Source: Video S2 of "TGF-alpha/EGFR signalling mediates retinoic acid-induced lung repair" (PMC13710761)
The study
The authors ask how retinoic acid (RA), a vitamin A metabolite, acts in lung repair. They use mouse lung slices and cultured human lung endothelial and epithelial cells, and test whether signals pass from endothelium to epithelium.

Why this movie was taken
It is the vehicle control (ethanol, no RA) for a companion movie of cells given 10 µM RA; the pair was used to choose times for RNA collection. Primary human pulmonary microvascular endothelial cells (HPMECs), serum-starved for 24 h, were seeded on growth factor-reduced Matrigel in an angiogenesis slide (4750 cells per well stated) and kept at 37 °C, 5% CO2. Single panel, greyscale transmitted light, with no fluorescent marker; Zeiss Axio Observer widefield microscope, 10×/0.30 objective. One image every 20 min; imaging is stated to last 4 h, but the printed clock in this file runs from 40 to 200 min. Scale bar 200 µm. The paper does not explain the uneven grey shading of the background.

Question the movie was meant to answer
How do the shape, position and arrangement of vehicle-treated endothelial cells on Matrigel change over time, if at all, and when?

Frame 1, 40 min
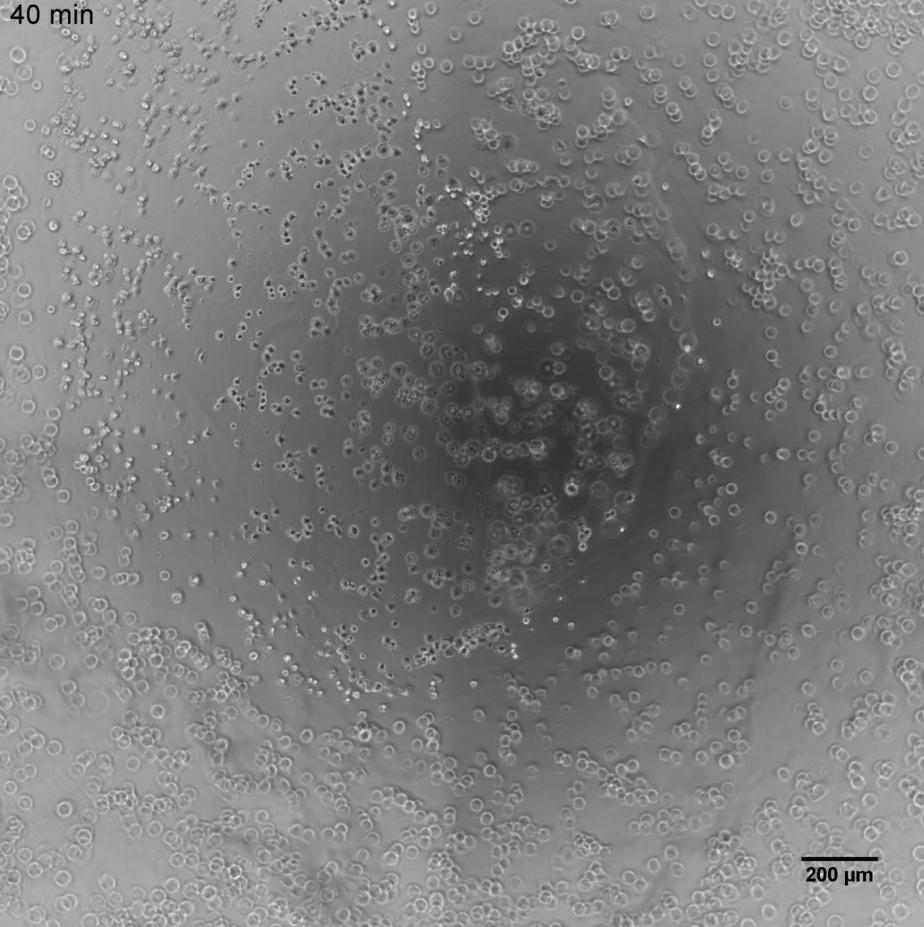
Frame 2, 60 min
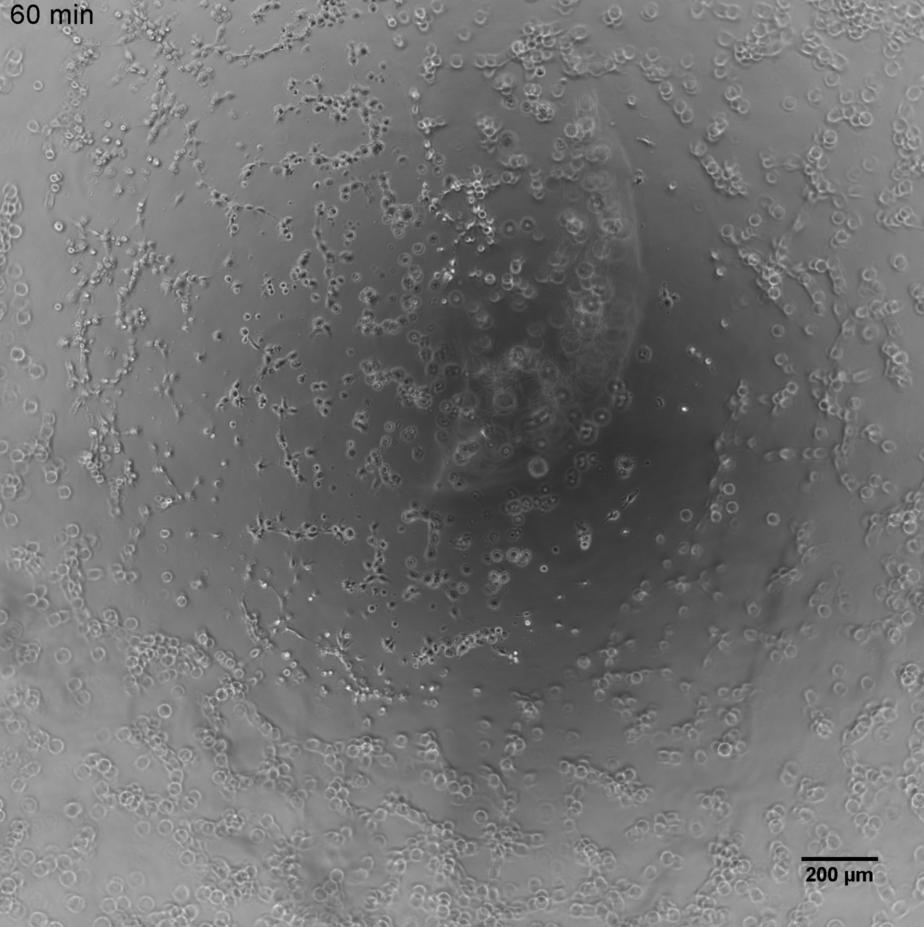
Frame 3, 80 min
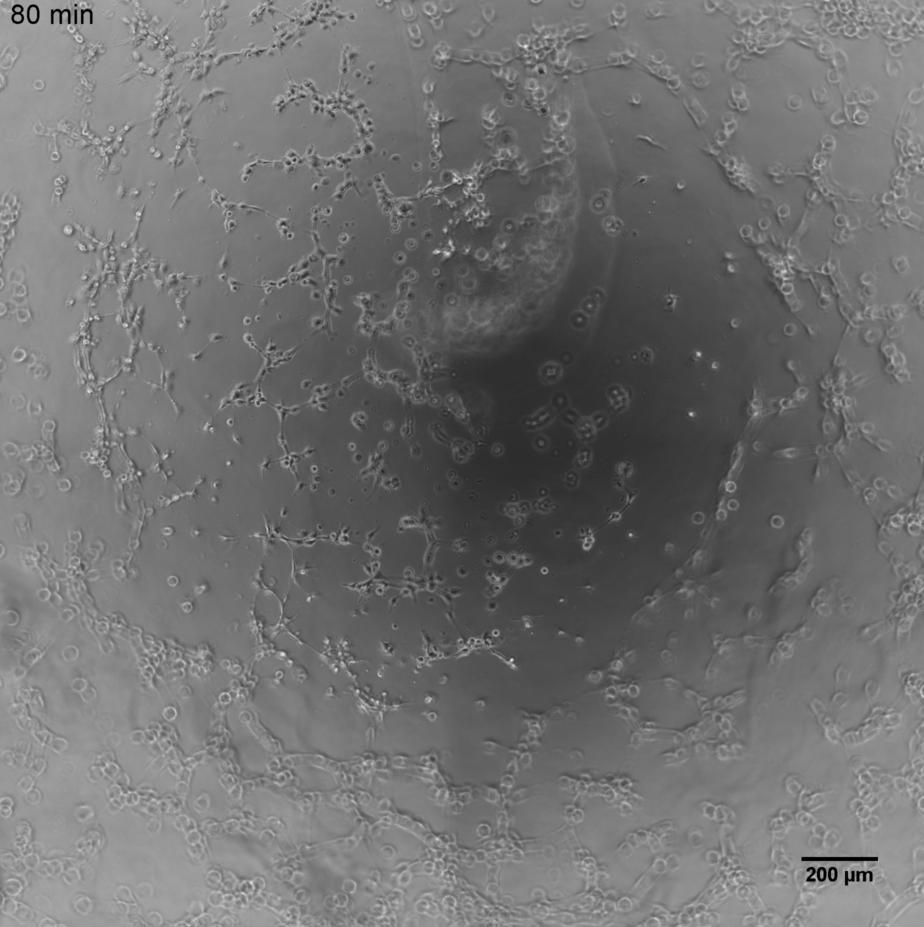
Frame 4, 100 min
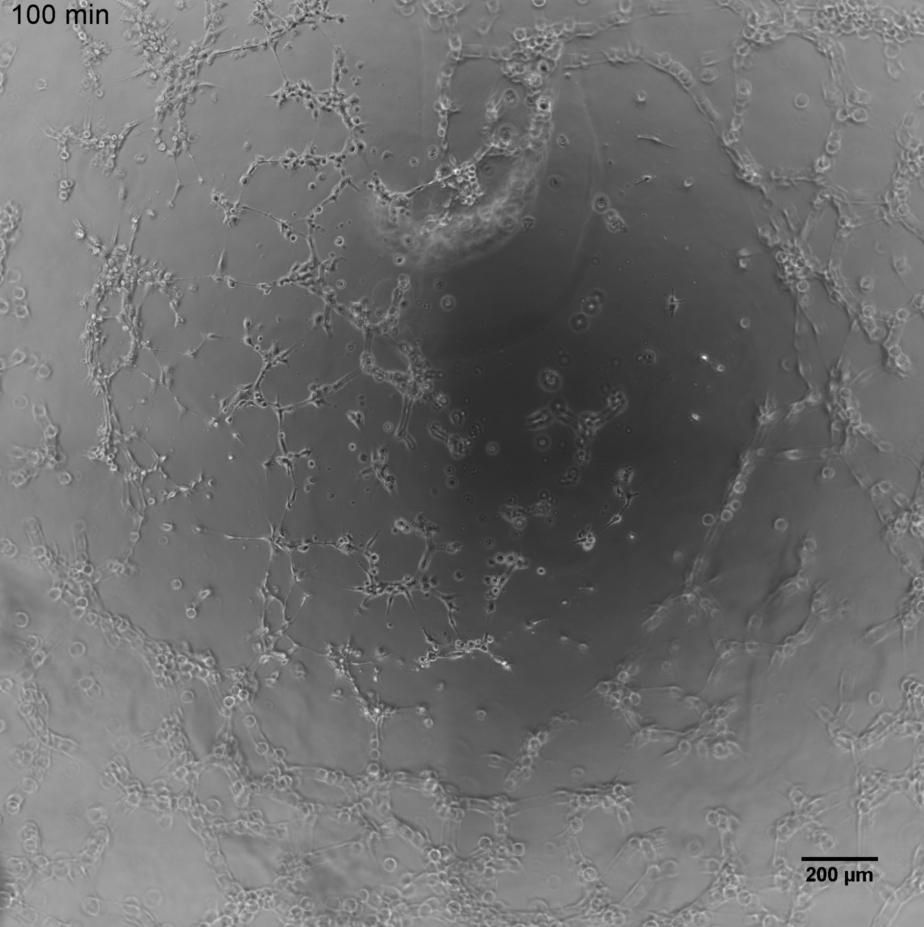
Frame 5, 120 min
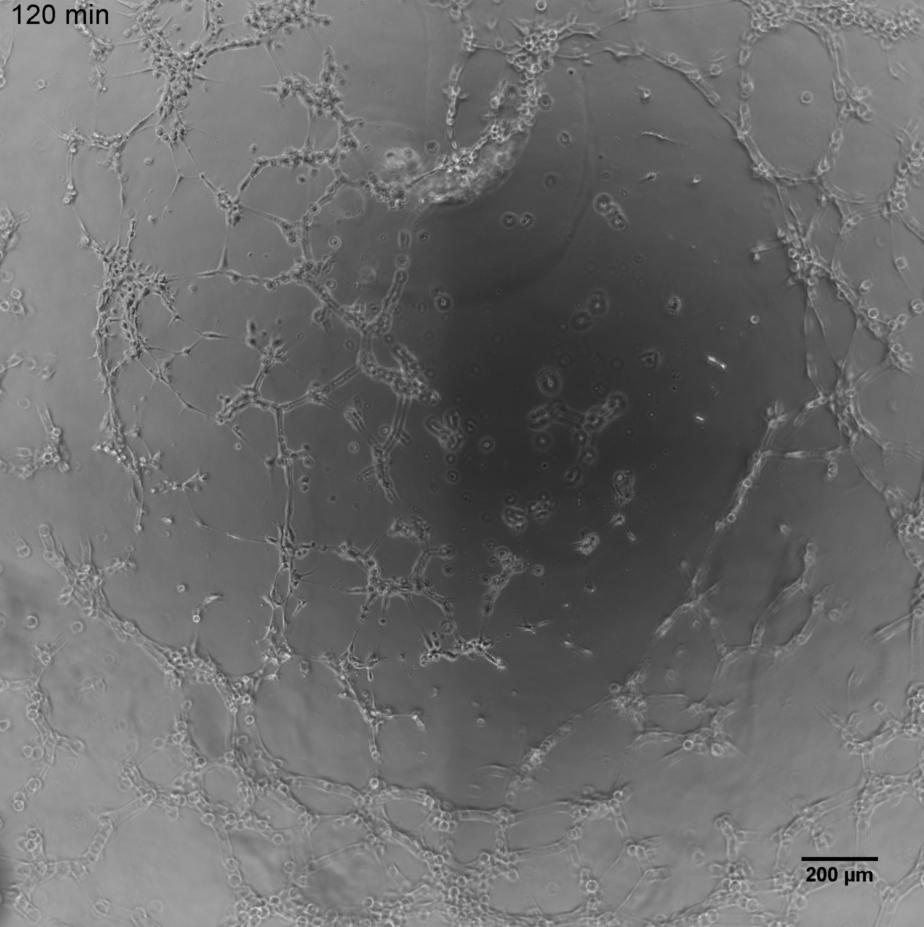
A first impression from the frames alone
The bare centre may be a tear in a cell-laden gel film, with two lips recoiling in opposite directions, rather than a network mesh. Seen: a faint curved edge borders the crowd at 40 min. The crowd then withdraws one way over hundreds of micrometres, the far-flank cords move the other way, and a few cells between them barely move. Both movements fade by about 160-200 min. Inference: one rupture in a loose upper film would explain the opposed motion, the shared slowing and the cells left behind. Ordinary mesh formation would not explain the speed, which exceeds usual endothelial crawling. If so, the largest 'hole' in this well is partly a gel-mechanics event and should not be scored as tube formation.

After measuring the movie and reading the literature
A loose cell-laden flap retracts, one-sided
In one untreated control well, much of the large bare patch opens because what looks like a loose, cell-covered film shrinks back over a deeper layer of cells, while the slower outward drift of the surrounding cords looks like ordinary cell pulling on soft gel and not a second torn edge.

What is missing should come first. This is one event in one well. There are no beads, depth stacks, cell-free wells or inhibitors, so the nature of the moving material and the force behind it are untested, and the movie begins after the edge had formed.

The first reader nevertheless saw something real. At 40 min a thin curved line borders the crowded centre. The crowd then withdraws up and left and packs into a thick band, and a second smooth, nearly cell-free rim follows outside it. The crowd edge travels about 970 µm between 60 and 200 min, fastest at 60-80 min (early positions are eye readings).

Two measurements favour a loose film. Interior patches move toward an upper-left anchor (17 of 19, then 7 of 7), further the farther they lie from it, as in a shrinking sheet. And of the objects in the vacated area that could be traced, 13 of 20 stayed within 5 px from 60 to 80 min and 16 of 22 from 80 to 100 min. A minority moved far (4 and 3), others could not be traced, and only 6 of 19 could be followed back to 40 min. Sliding of one layer over another is therefore likely, not proven. Calling the film Matrigel, contracted by its cells, is inference.

The second half of the idea, an opposite lip recoiling from the same rupture, is not supported. The flank does move outward (14 of 15 tracks), but so do 12 of 15 isolated objects in the gap, by an amount that rises toward the cord and stops or reverses behind it. So does the bottom (16 of 17). The flank is much slower, about 10-40 µm per 20 min. This resembles cells pulling a soft gel into cords. A faint line on that side keeps the two-lip version alive.

The RA well shows no such edge, but one well each says nothing about RA. Its largest hole is also as big by a simple measure, so hole size alone does not flag this well.

The source passages and supplement do not mention the event, though a printed still shows its result; main Fig. 2 was not available. Published counts come from five experiments at 90 min, so the caution covers this movie, not those means.

The principle is known. PMC6834294 shows contractile cells tearing and carrying Matrigel and punctures widening, and PMC6327038 shows lasting gel recruitment. What remains is one unusual example, probably a surface defect exposed by normal tension.

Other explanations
1. One rupture with two recoiling lips (the reader's version), ~12%. For: opposed directions, a thin oblique line tangent to right-flank cells at 60 min, and 14/15 flank tracks outward. Against: no convincing travelling rim on the right; 12 of 15 isolated gap objects also move outward, with shift rising toward the cord (Spearman 0.67, 21 tracks, p 0.0009) and reversing or stopping behind it (1/6 outward, 3/6 inward); 16/17 bottom tracks also move outward; flank roughly ten times slower with a flatter time course. The graded gap argues against a clean free lip but does not prove continuity without beads.

2. Ordinary hole opening only, with no separate film, ~13%. For: published Matrigel holes open by tearing and creep with gel and cells moving together; interior patch speeds (~160-240 µm/h) are near the published ~150 µm/h creep; the 60-80 min sliding evidence is incomplete. Against: two nested edges, most traceable objects staying put, no such edge in S1.

3. Another gelatinous clump (DNA or mucus from dead cells, a settled clot), ~10%. Would give the same rim; not excluded without stains.

4. Imaging artefact: rejected. Flap and islands move differently in the same frames, the tile seam near x 430-450 does not travel, and the field jump comes after most of the retraction.

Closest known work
PMC6834294 (opened) is nearest. Same: human microvascular endothelial and other cells on Matrigel; holes interpreted as mechanical failure of the cell-gel composite; gel and cells co-move; a pipette-tip puncture expands under contractile tension; myosin inhibitors slow hole growth; creep ~150 µm/h described as consistent with observed speeds; it also warns that tube assays mainly report contraction. Differs: the puncture was deliberate and in A431 cells, and the parts I read describe no one-sided loose film with a cell-poor rim passing over stationary cells. That single instance is all that is left as new here.

PMC6327038 (opened): endothelial cells on bead-loaded Matrigel gather gel beneath networks, largely irreversibly. Fits the cords; no flap in passages read.

PMC4263020 and PMC9600603: seen in search results only.

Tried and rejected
Whole-field drift: median shifts mostly 0-2 px per step, too small to explain the flap. Automatic crowd-edge detection failed at 40-80 min, and the rim detector failed at 100 min; strip readings used instead. Largest-empty-circle did not separate the movies (59 px here, 63 px in S1): by that measure the S1 holes are as large, because islands and debris break up the bare centre here. It therefore gives no support to an abnormal hole. Linear strain fit at 40-60 min poor for vertical shift (R2 0.37); good at 60-80 min (0.93, 0.95) on only 10 vectors. Shared slowing does not discriminate: both flap and flank slow, but so would ordinary patterning. A second lip on the right was looked for and not convincingly found. Main Fig. 2 could not be opened.

